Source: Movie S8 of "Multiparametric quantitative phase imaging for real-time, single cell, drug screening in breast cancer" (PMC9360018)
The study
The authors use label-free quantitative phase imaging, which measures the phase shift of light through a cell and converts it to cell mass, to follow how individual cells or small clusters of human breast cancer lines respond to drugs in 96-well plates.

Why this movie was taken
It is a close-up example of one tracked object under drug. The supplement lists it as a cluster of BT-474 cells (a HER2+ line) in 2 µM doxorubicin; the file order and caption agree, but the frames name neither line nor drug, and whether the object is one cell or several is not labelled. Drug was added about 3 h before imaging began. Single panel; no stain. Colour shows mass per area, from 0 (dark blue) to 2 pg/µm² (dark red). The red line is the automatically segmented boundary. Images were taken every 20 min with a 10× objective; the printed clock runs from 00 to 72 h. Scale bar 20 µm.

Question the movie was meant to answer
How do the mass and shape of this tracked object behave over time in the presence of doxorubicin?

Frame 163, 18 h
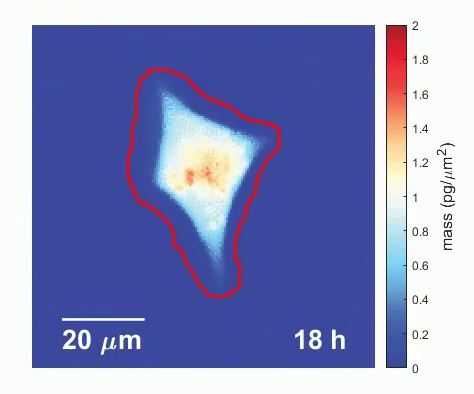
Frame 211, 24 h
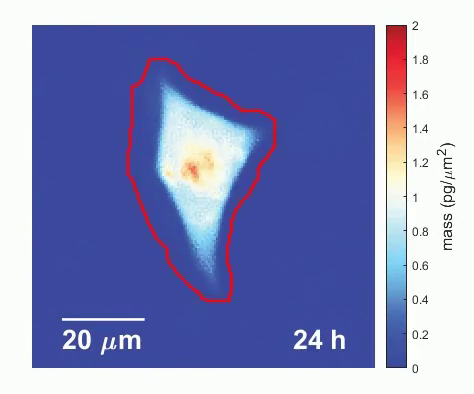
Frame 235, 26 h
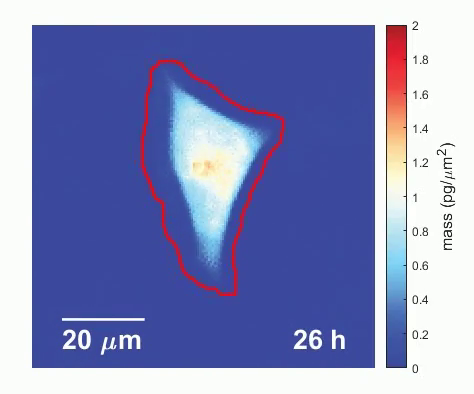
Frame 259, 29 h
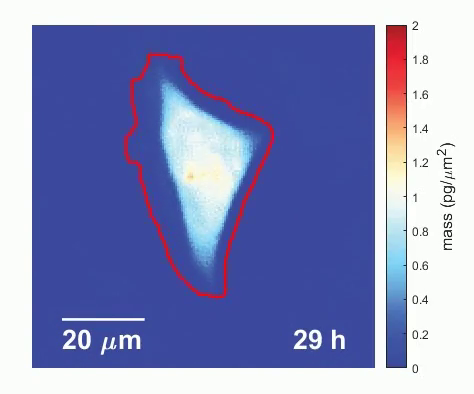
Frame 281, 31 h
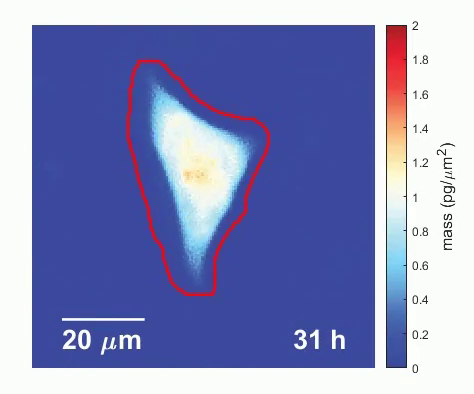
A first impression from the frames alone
Dense central foci dwindle in number and strength before the mass decline becomes clear. Beneath the hour-to-hour swings there is a trend. At 17-19 h several separate foci reach about 1.6-1.7 pg/µm². By 21-25 h mainly one strong focus remains beside weaker spots, at 26-27 h it is compact at about 1.4-1.5, and by 29-37 h only pale specks near 1.2-1.3 remain. Summed mass holds near 450 pg until about 31 h, so the dimming seems to lead the loss by several hours. If the foci are nucleoli, this order would fit doxorubicin's known block of ribosomal RNA synthesis causing a later biosynthetic failure. Dispersing organelles or slight flattening could look the same, and dense material reappears after 43 h.

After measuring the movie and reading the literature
Dense spots fade before mass loss, then return
In one doxorubicin-treated breast cancer object the dense central spots brightened until about 17 hours, faded while total mass was still nearly level, and came back while mass kept falling, so the fading is real but is weak evidence that failing nucleoli caused the loss.

First, what cannot be tested here: there is no nucleolar marker, no measure of ribosomal RNA, and only one treated and one untreated BT-474 object. Cause is open.

The fading is real in this one object. From 16-19 h to 29-37 h the densest pixels fall from 1.52 to 1.23 pg/µm² and the dense-to-median ratio from 1.57 to 1.37, with a steady trend (rho -0.88). Projected area stays level, and edges stay equally sharp to 31 h, so spreading and defocus do not explain most of it; softer edges at 31-37 h may deepen the trough. The number of foci does not fall when judged against local surroundings (6.1 versus 6.25).

The claimed order is also partly right. By 28-31 h the contrast is down 13-27% while mass is down only 2.6%; mass then falls at about 5 pg/h. The paper's own curve for this object, Supplementary Fig. S3m, is likewise near level from about 20 to 30 h. Against the end of net growth, however, the lead is small: 1-4 h depending on the measure, with three of four intervals reaching zero or below.

The nucleolar story is still weak. Contrast at 0-6 h is nearly as low as at 29-37 h, although the object was growing then. It climbs until about 20 h after drug addition and returns by 43-58 h while mass goes on falling. Part of the dense material reaches the corner of the body at 11-17 h. In HeLa cells, with other drugs, direct polymerase I inhibitors raise nucleolar optical thickness or refractive index within hours.

My preferred reading, reversible redistribution during shape change, is only about 55% likely. Contrast follows outline concavity over the movie (rho -0.59; -0.81 during the fade), but this vanishes image to image (-0.11). The same-line DMSO object loses peak brightness to a similar degree (ratio 1.71 to 1.54) while gaining mass, yet its fine contrast is unchanged (0.084), its area grows by a third and its foci count rises. It is therefore not a clean repeat, and a drug-related change in texture is not excluded. The foci pattern also persists for hours, as nucleoli could.

All five main figures and Supplementary Fig. S3 were viewed; none analyses foci. The nearest work opened, PMC11169520, already measures nucleoli by phase under drugs. What remains is one unmarked object, of low interest until raw phase from many treated and DMSO objects is measured with a nucleolar marker.

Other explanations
1. Nucleolar failure from rRNA block causing mass loss: about 12%, raised from my first draft. For: order of dimming and clear loss; texture loss absent from the one DMSO object; persistent foci; doxorubicin is listed as an rRNA-synthesis inhibitor (PMC4770724). Against: foci brighten until about 20 h after drug addition; they return while mass falls; part reaches the body's corner; Pol I inhibitors raise nucleolar optical thickness (PMC11169520) and actinomycin D raises nucleolar refractive index (PMC6679011). These were short HeLa treatments with other drugs; actinomycin D also shrinks nucleoli, which at 10x could lower contrast.
2. Another drug-related change, such as organelle dispersal or chromatin change with growth arrest: about 18%. Fits timing and the texture difference from DMSO; no direct test.
3. Focus drift as main cause: about 8%; may deepen 31-37 h. One autofocus per cycle, but edges steady at 16-31 h and detrended ratio-edge correlation 0.08. Edge sharpness is an indirect focus test.
4. Whole-body flattening alone: about 5%; area flat, normalised ratio still falls.
5. Display or compression artefact: about 2%; no saturation in this movie.

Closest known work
Nearest, opened: PMC11169520, label-free holographic detection of nucleoli with a fibrillarin marker; 2 h DRB/roscovitine lower and actinomycin D/CX-5461 raise nucleolar optical thickness, with live imaging. Left as new here: only that one unmarked BT-474 object shows a slow fade and return of dense foci over 3 days in doxorubicin, alongside its mass.
PMC9360018 (opened): same object and mass curve, foci not analysed.
PMC6679011 (opened): tomography of HeLa nucleoli; actinomycin D shrinks them and raises refractive index; other drug, hours scale.
PMC12937983 (opened): doxorubicin nucleolar caps at 2 h in HCT116, fewer caps and dispersed fibrillarin in p53-null cells; fluorescence, no mass.
PMC4770724 (opened): review listing doxorubicin as rRNA-synthesis inhibitor.
PMC7721808 (search hit only): compartment dry mass by phase imaging plus AI.

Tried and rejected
Dropped from my first draft after checks: "no lead" (too strong; foci are down 13-27% when mass is down 2.6%) and "the untreated object does the same" (only peak brightness does, texture does not). Relative foci count: no trend. Focus as full explanation: not supported for 16-31 h. Area spreading as full explanation in the treated object: area flat. Mass thresholds 0.2/0.3/0.6 pg/µm² give the same rise and fall. S5 raw maxima not used: they jump 1.4-1.95 between frames. Nucleus could not be outlined. A check failed (syntax) and was rerun as; a check stopped at its last print, redone in a check.

